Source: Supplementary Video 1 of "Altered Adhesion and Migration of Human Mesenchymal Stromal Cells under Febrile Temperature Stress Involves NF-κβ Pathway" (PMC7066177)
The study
The authors grow mesenchymal stromal cells from the Wharton's jelly of human umbilical cords (WJ-MSCs) at 37 °C (control) or at 40 °C for 48 h, and compare cell shape, adhesion, migration and gene expression.

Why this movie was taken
It is one of two time-lapse movies made to follow the migration of individual cells in real time, one for each temperature. The caption does not say which is which; from the file order this is probably the 37 °C control, but that is not certain. Cells were seeded sparsely (4000 cells/cm2) in glass-bottom dishes and filmed by transmitted-light differential interference contrast (DIC), in a chamber with 5% CO2 held at the experimental temperature. There is no fluorescent marker; grey shading shows cell relief. Single panel. The methods give one frame per minute for about 3 h, but the file has about 240 distinct frames, so its exact timing is unsure. No clock or scale bar is visible in the first and last frames.

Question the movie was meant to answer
How do individual WJ-MSCs move over a few hours at this culture temperature?

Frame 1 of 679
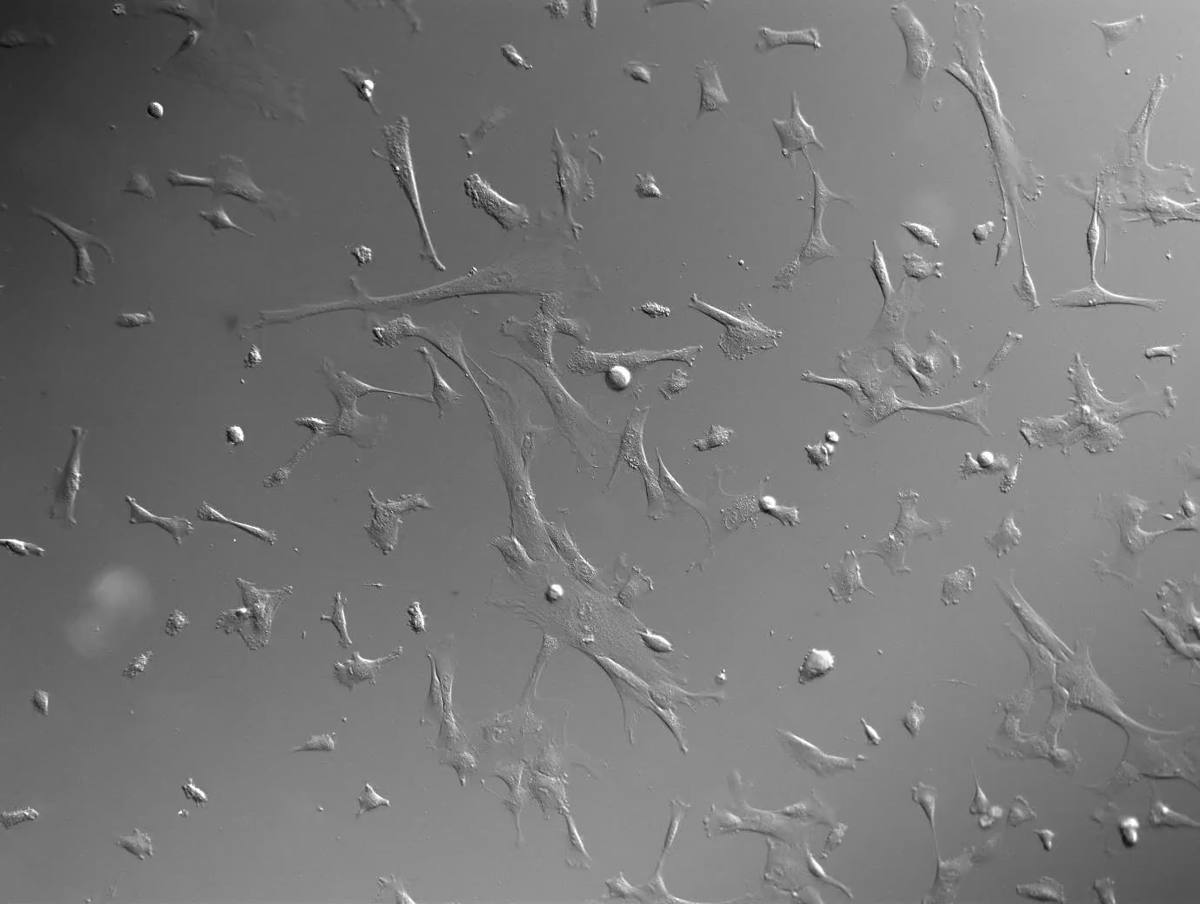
Wharton's jelly stromal cells are adherent, fibroblast-like cells that crawl singly over a substrate. In crawling cells of this type, actin polymerisation pushes out a flat lamella, integrin adhesions anchor it to the dish and transmit traction, and myosin II contraction pulls the body forward and frees the rear. Speed and persistence depend on how fast adhesions form and release, and on whether one protrusion wins over its rivals. Temperature could affect all of these steps, directly through reaction rates or through altered gene expression; this movie, probably the 37 °C control, follows them at one temperature.

The population is attached and mostly spread, but very uneven. Some cells are long spindles with thin tails, a shape that suggests polarity; others extend several arms, as if protrusions were competing, and broad, thin lamellae barely stand out in DIC relief. Many small, compact cells have little spread area, and a few round, highly refractile ones could be dividing, weakly attached or dying. Most cells have open substrate around them, though some overlap in central and right-hand clusters, where contact may constrain movement. Polarised shape only hints at direction; a single frame cannot show which cells are moving.

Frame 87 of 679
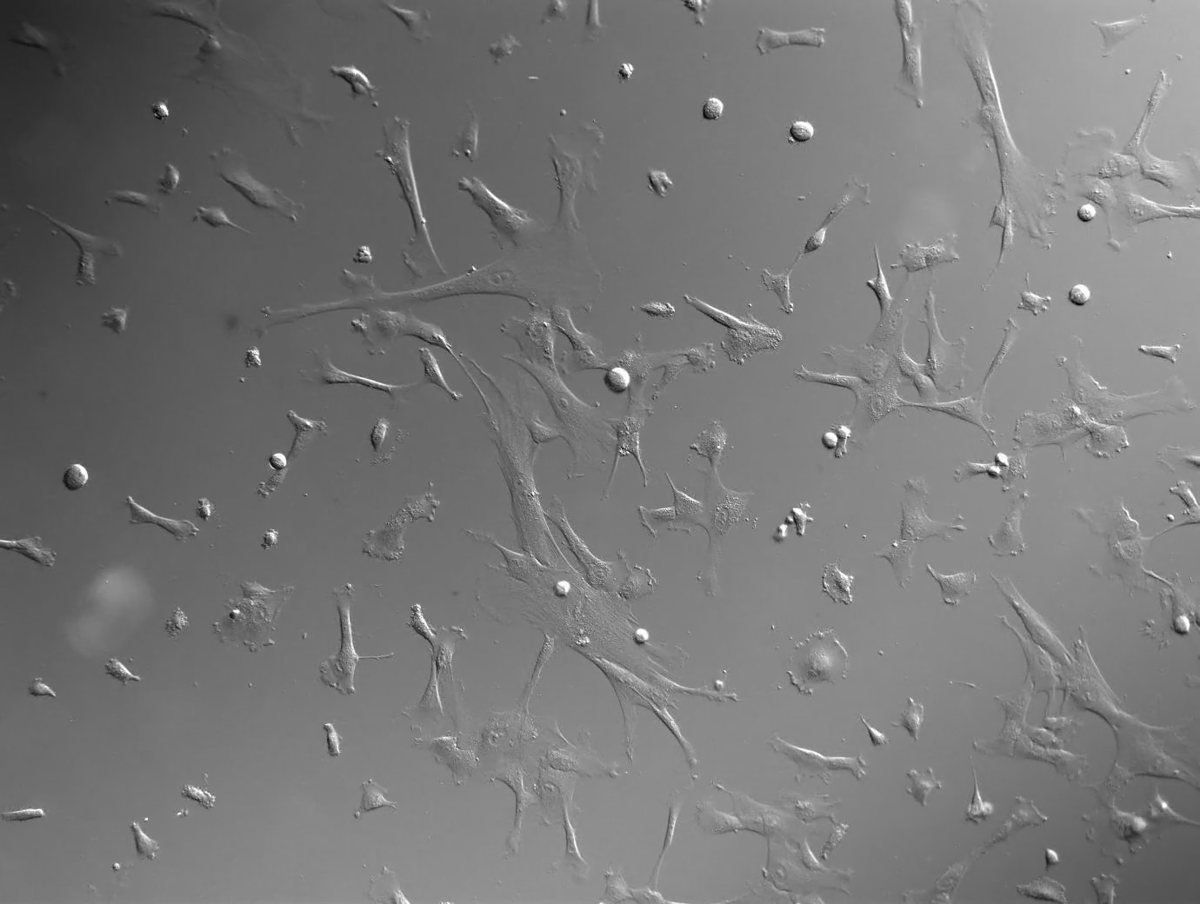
The population is remodelling its adhesions much faster than it is travelling: small cells crawl, retract or round, while the large, broad cells in the central cluster mostly hold position. Several spread cells release the substrate; the star-shaped cell in the upper right shrinks to a teardrop and then a smooth ball. Focal adhesion disassembly with rising cortical tension would do this. Entry into mitosis is a likely cause, but detachment would look the same until daughters appear. Nearby, the wide-footed, T-shaped figure proves to be two neighbouring cells: the foot draws in first and rounds, then the leg rounds around its own thickened body, and the strand between them thins and breaks. Neither cell shows a furrow, so this is not a division.

The opposite occurs below the central cluster, where a refractile cell flattens into a disc with a lamella all round, a spread but unpolarised state. A long-tailed cell shortens its tail and broadens its front, leaving a small, separate cell behind.

One many-armed figure at left has resolved into separate cells, so some shapes I read as competing protrusions were probably cells in contact.

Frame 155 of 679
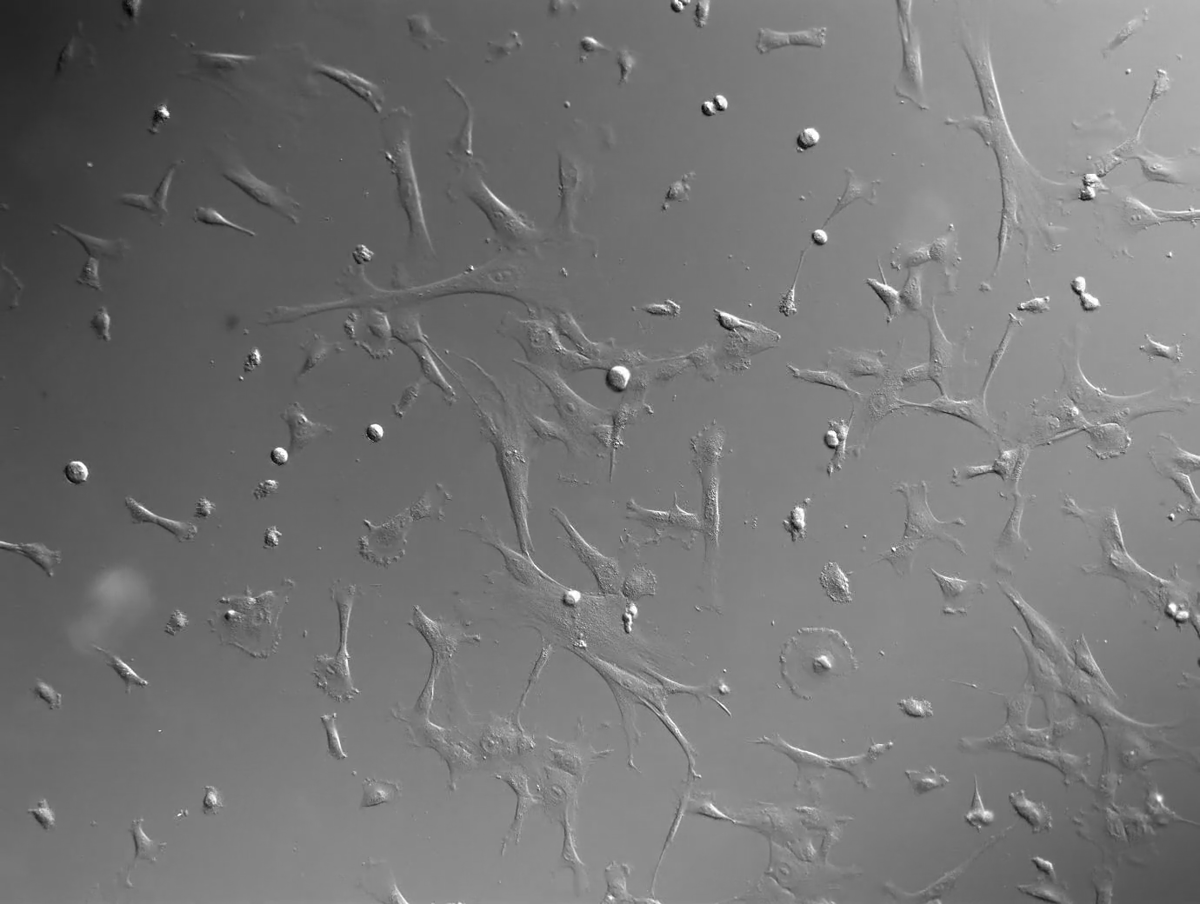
Several cells have gone through cytokinesis, which strengthens mitosis over detachment as the reason many were rounding. In the upper field, at least three smooth balls have each become a tight pair of similar size, as expected when an actomyosin ring pinches one cell into two. Two of them are the neighbours that made up the T-shaped figure, so both were in mitosis at the same time. Other balls stay single, including the large one in the central cluster, so not every round cell is proven mitotic. A small cell left of the cluster has newly rounded. Over the lower cluster, another ball turns irregular and lobed; division or apoptotic blebbing could do this.

Left of the cluster, a spindle thins to a strand, then parts abruptly, and its two ends recoil into small bodies. It never rounded beforehand, so the film shows no division here; two linked cells pulling on a shared contact fit best, although sisters from a division before filming cannot be excluded.

The long central cell abruptly narrows its broad lower end to a tail, probably by adhesion release and contraction. The disc-shaped cell keeps widening evenly without choosing a front.

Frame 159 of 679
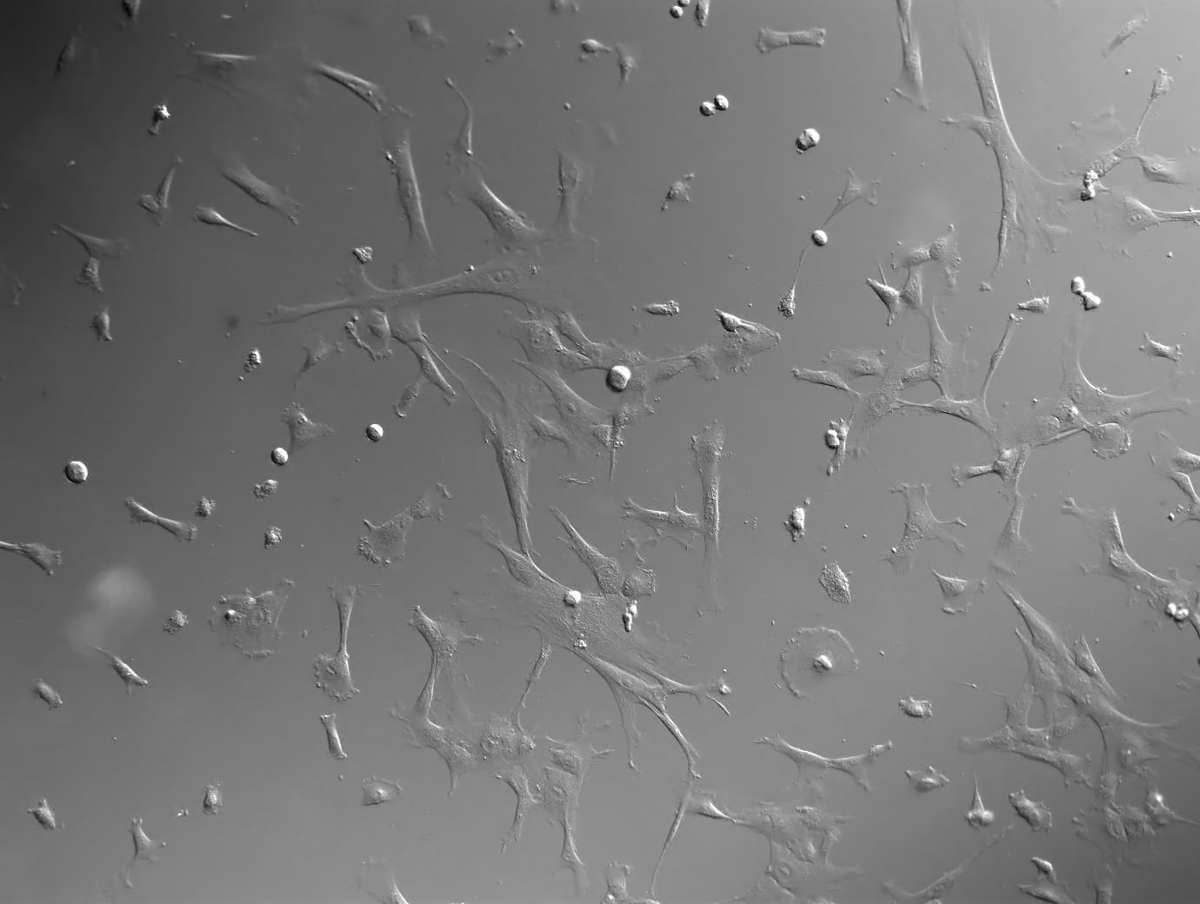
Over this short interval, small cells change shape at their edges while the large cells hold their adhesions and hardly move. The clearest event is in the upper left, where a small, stretched cell lying against an upright spindle loses its far attachment and contracts into a compact body beside it, while the spindle keeps its shape. In a single frame the two look like one cell with rival arms, but they met as separate cells, so this is release of one cell's adhesions under its own myosin tension rather than a contest between protrusions of one cell.

The reverse occurs near the top, where a compact, refractile cell lengthens and flattens toward its neighbour, as in early respreading. Left of the central cluster, the fan-shaped cell redraws its ruffled margin with little net movement, consistent with lamellipodial protrusion and withdrawal in near balance.

Most single balls stay round, so their mitotic status remains open; the large upper one looks slightly lobed, possibly the start of a furrow. The upper daughter pairs stay close together. The disc-shaped cell looks slightly less even along its lower right edge, too weak a change to call polarisation.

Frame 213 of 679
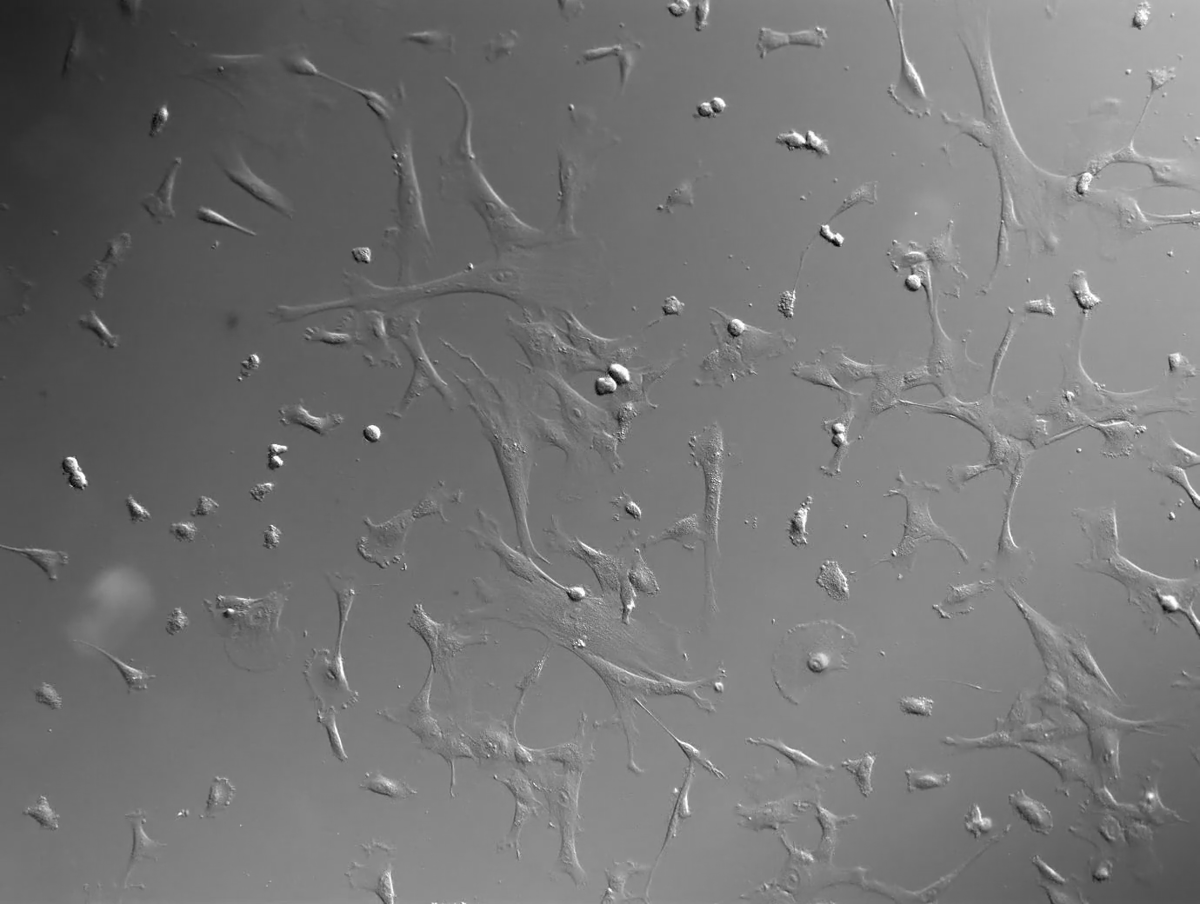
Mitosis is now the best-supported reason for most of the rounding, because several cells that had stayed single complete cytokinesis. The lobed upper ball cleaves first, confirming the suspected furrow, and the ball in the central cluster parts almost at the same time, both within a small early part of the interval. The upper daughters soon turn irregular as they begin to reattach, while the central pair stays round. Balls at upper right, left of centre and far left then become pairs in turn. One ball left of the cluster remains single, so its status is open. Meanwhile a pointed cell in the right-hand group rounds up, perhaps entering mitosis.

Spread cells release adhesions in bursts. The arm left of the upright spindle below the central cluster holds, then abruptly disappears, leaving a small refractile body at its far end; a torn-off fragment or a separate cell would both fit. The long process below the lower cluster likewise breaks its curve and leaves a slim, straighter cell.

The disc-shaped cell's centre flattens, probably exposing its nucleus, but it still chooses no front.

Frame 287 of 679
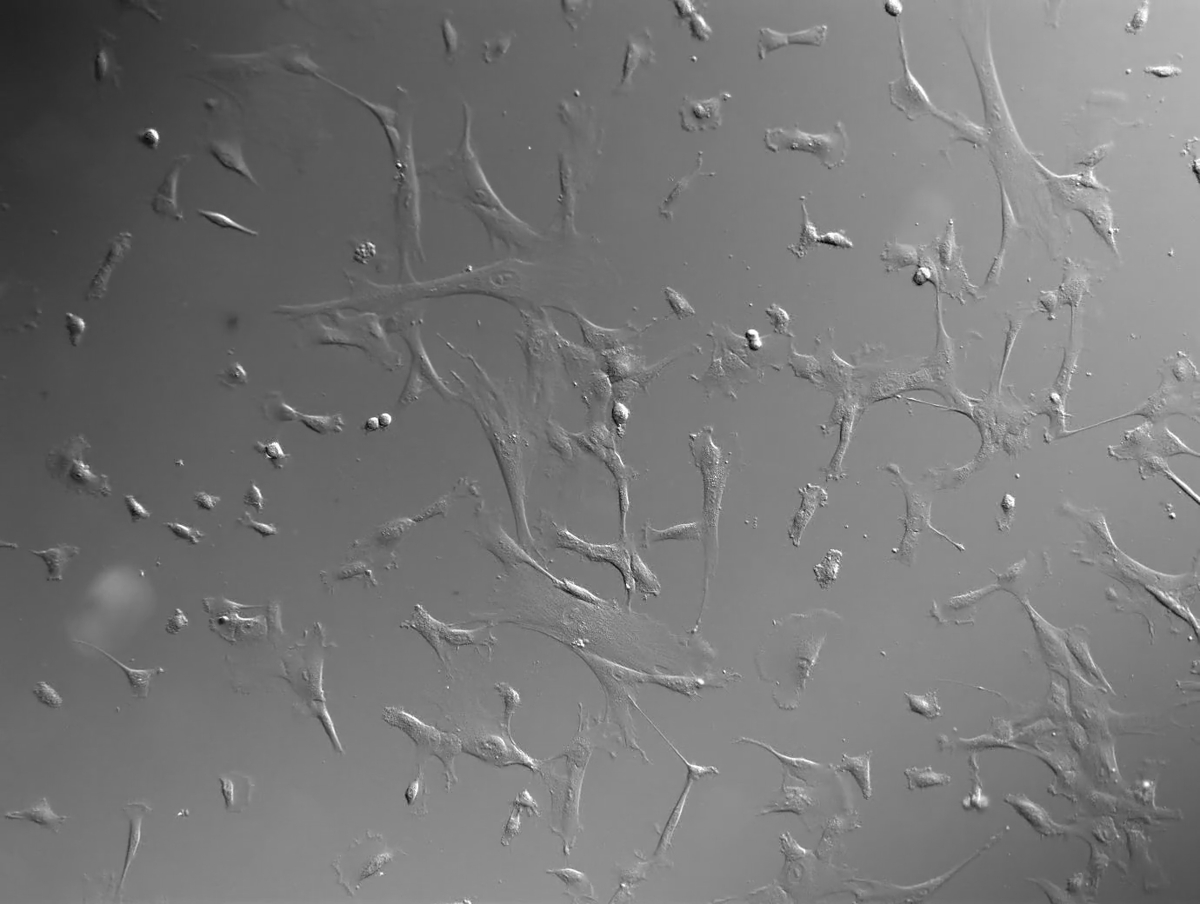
The dominant process is now mitotic exit: daughters rebuild adhesions and flatten, probably as cortical tension falls and actin-driven spreading resumes. The two upper pairs flatten without parting; the larger has become one long sheet with a lamella at each end, so sister cells spread while still in contact. The far-left pair spreads a ragged margin, and the upper-right pair lies flat but still close together. In the central cluster, the daughters lose their roundness and one flattens more than the other. New divisions continue. The last single ball left of the cluster becomes a pair early on, settling its status, and the ball just right of the cluster splits near the end.

In the right-hand group, the long downward process breaks in steps. Its lower end goes first and respreads as a flat cell, then the remainder shortens and a small refractile body separates, either a cell pulling free or a shed tail.

In the upper left, a flat cell shortens its tail and slides toward its lamella, a real if slow step of crawling. The disc-shaped cell finally loses symmetry: its body elongates and its lamella favours the upper side, probably early polarisation, though it has barely moved.

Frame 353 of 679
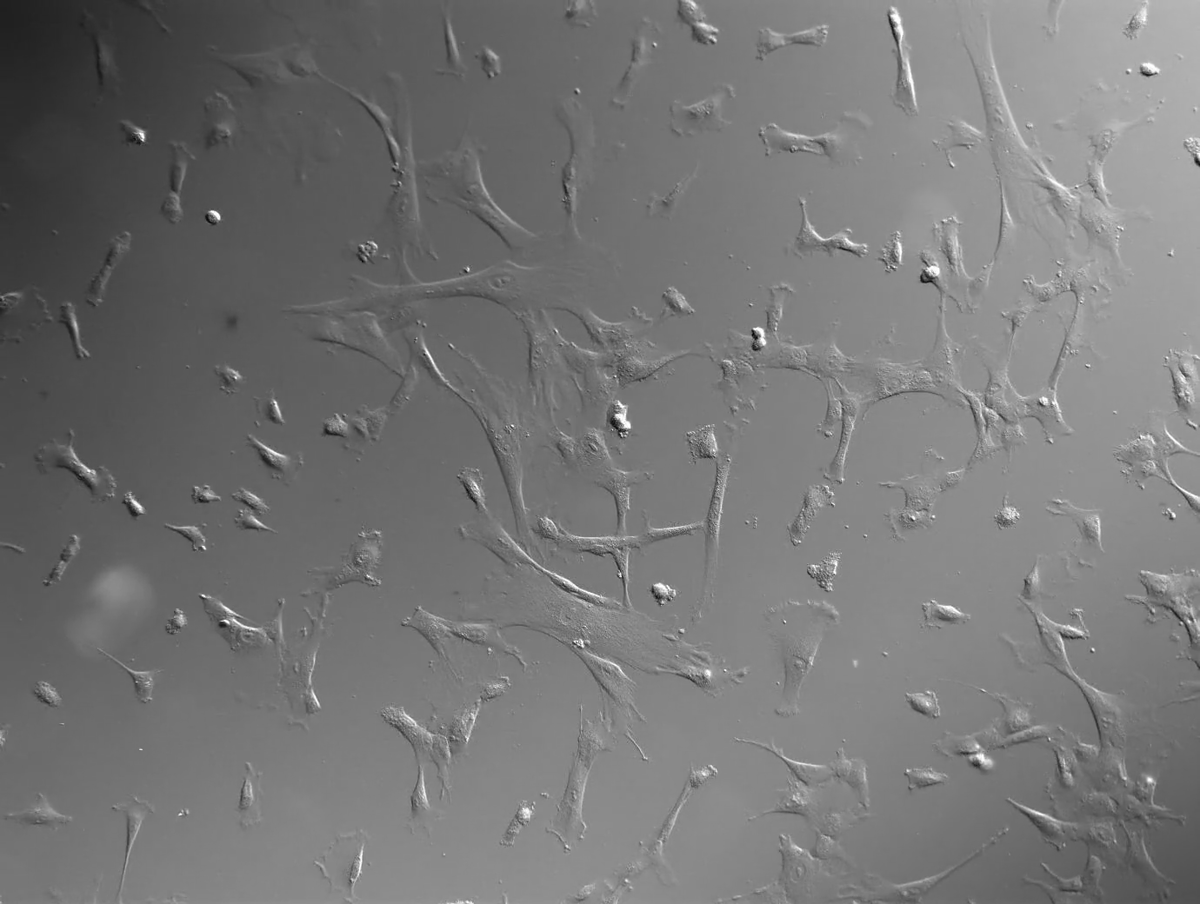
Polarised crawling now stands out. In the upper left, the flat cell keeps advancing behind its lamella and draws in its tail; over this and the previous interval its body has moved a little over half its own length. The disc-shaped cell has also broken symmetry, with a broad upper lamella and a body tapering to a tail below, probably with actin assembly concentrated at one edge and myosin contraction at the other, but its displacement is still small.

Elsewhere, cells pull free of their neighbours. Left of the lower cluster, a drawn-out cell figure separates early; its smaller part becomes a spindle that reaches the long cell's tip, while the larger one contracts, then respreads. In the upper right, a tethered cell releases its large neighbour and shortens into a straight spindle. Below the central cluster, a cell detaches from a branched group and stays compact; mitotic entry is possible but unproven.

Division continues. The ball in the right-hand group cleaves early, confirming that its rounding was mitotic, and the daughter pair left of the cluster flattens quickly. Late on, the compact cell within the cluster looks two-lobed, but the second lobe is a flat neighbour that lets go and condenses against it, not a daughter. An upper-left spindle rounds into a ball, perhaps entering mitosis.

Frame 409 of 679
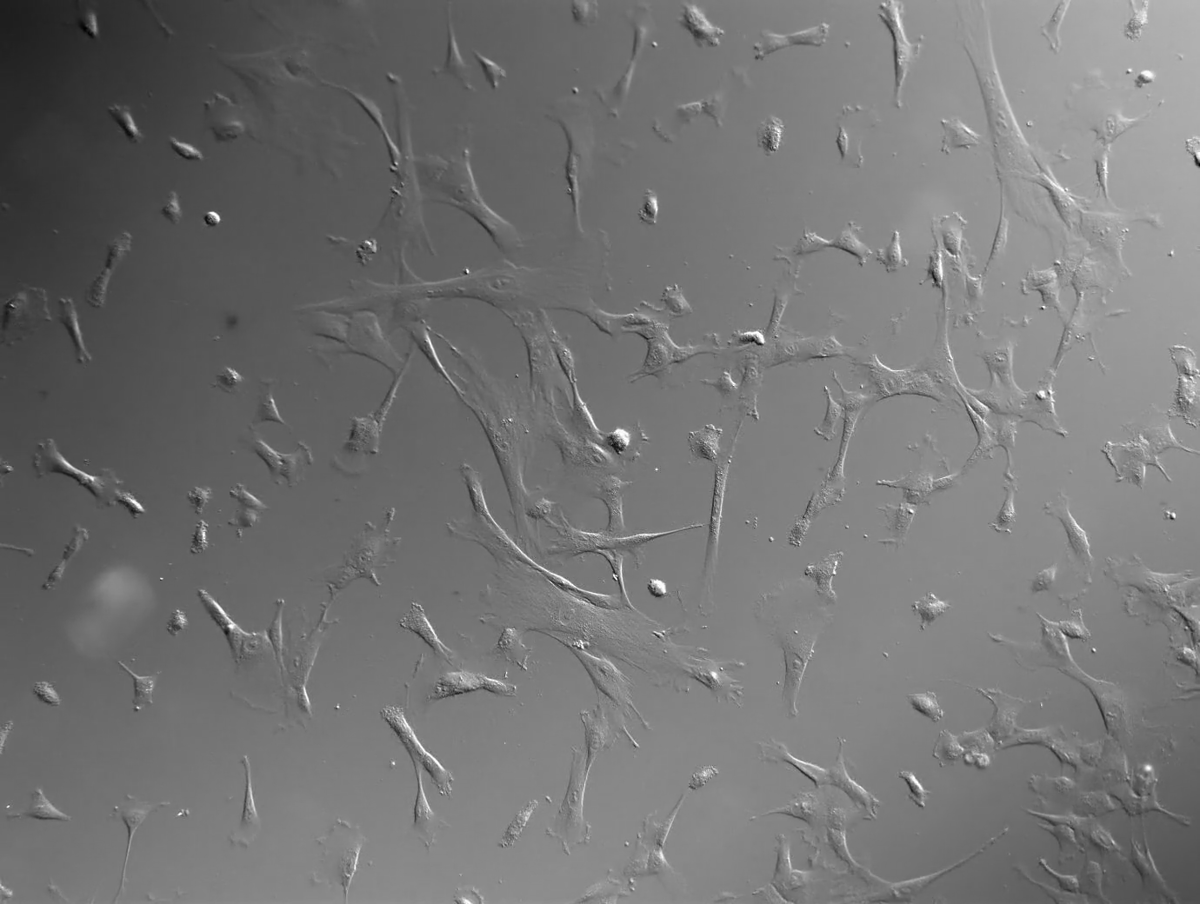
Traction now exceeds adhesion between several cells, so joined figures come apart while the large central cells stay anchored. The clearest case is the larger upper daughter pair: the sheet joining the sisters thins to a fine strand, then snaps, and both recoil into compact cells. They had spread for a long time with a lamella at each end, so their opposing traction probably broke the last link between them. Below the lower cluster, a two-armed figure breaks early into a spindle and a compact body. Later, the right-hand part of the branched group pulls free, contracts, then respreads with a broad lamella, consistent with actin-driven protrusion once its tether releases. The upper-left dumbbell also gives way to two bodies; these were neighbours that had met, not daughters.

Left of the central cluster, a compact cell pushes a lamella outward while its rear connection draws into a thin strand, the clearest directional advance here.

In the cluster, the refractile cell becomes one ball beside a newly condensed spindle. The compact cell that had detached below the cluster smooths into a ball, which favours mitotic rounding without proving it. The former disc-shaped cell narrows around its tail but hardly advances.

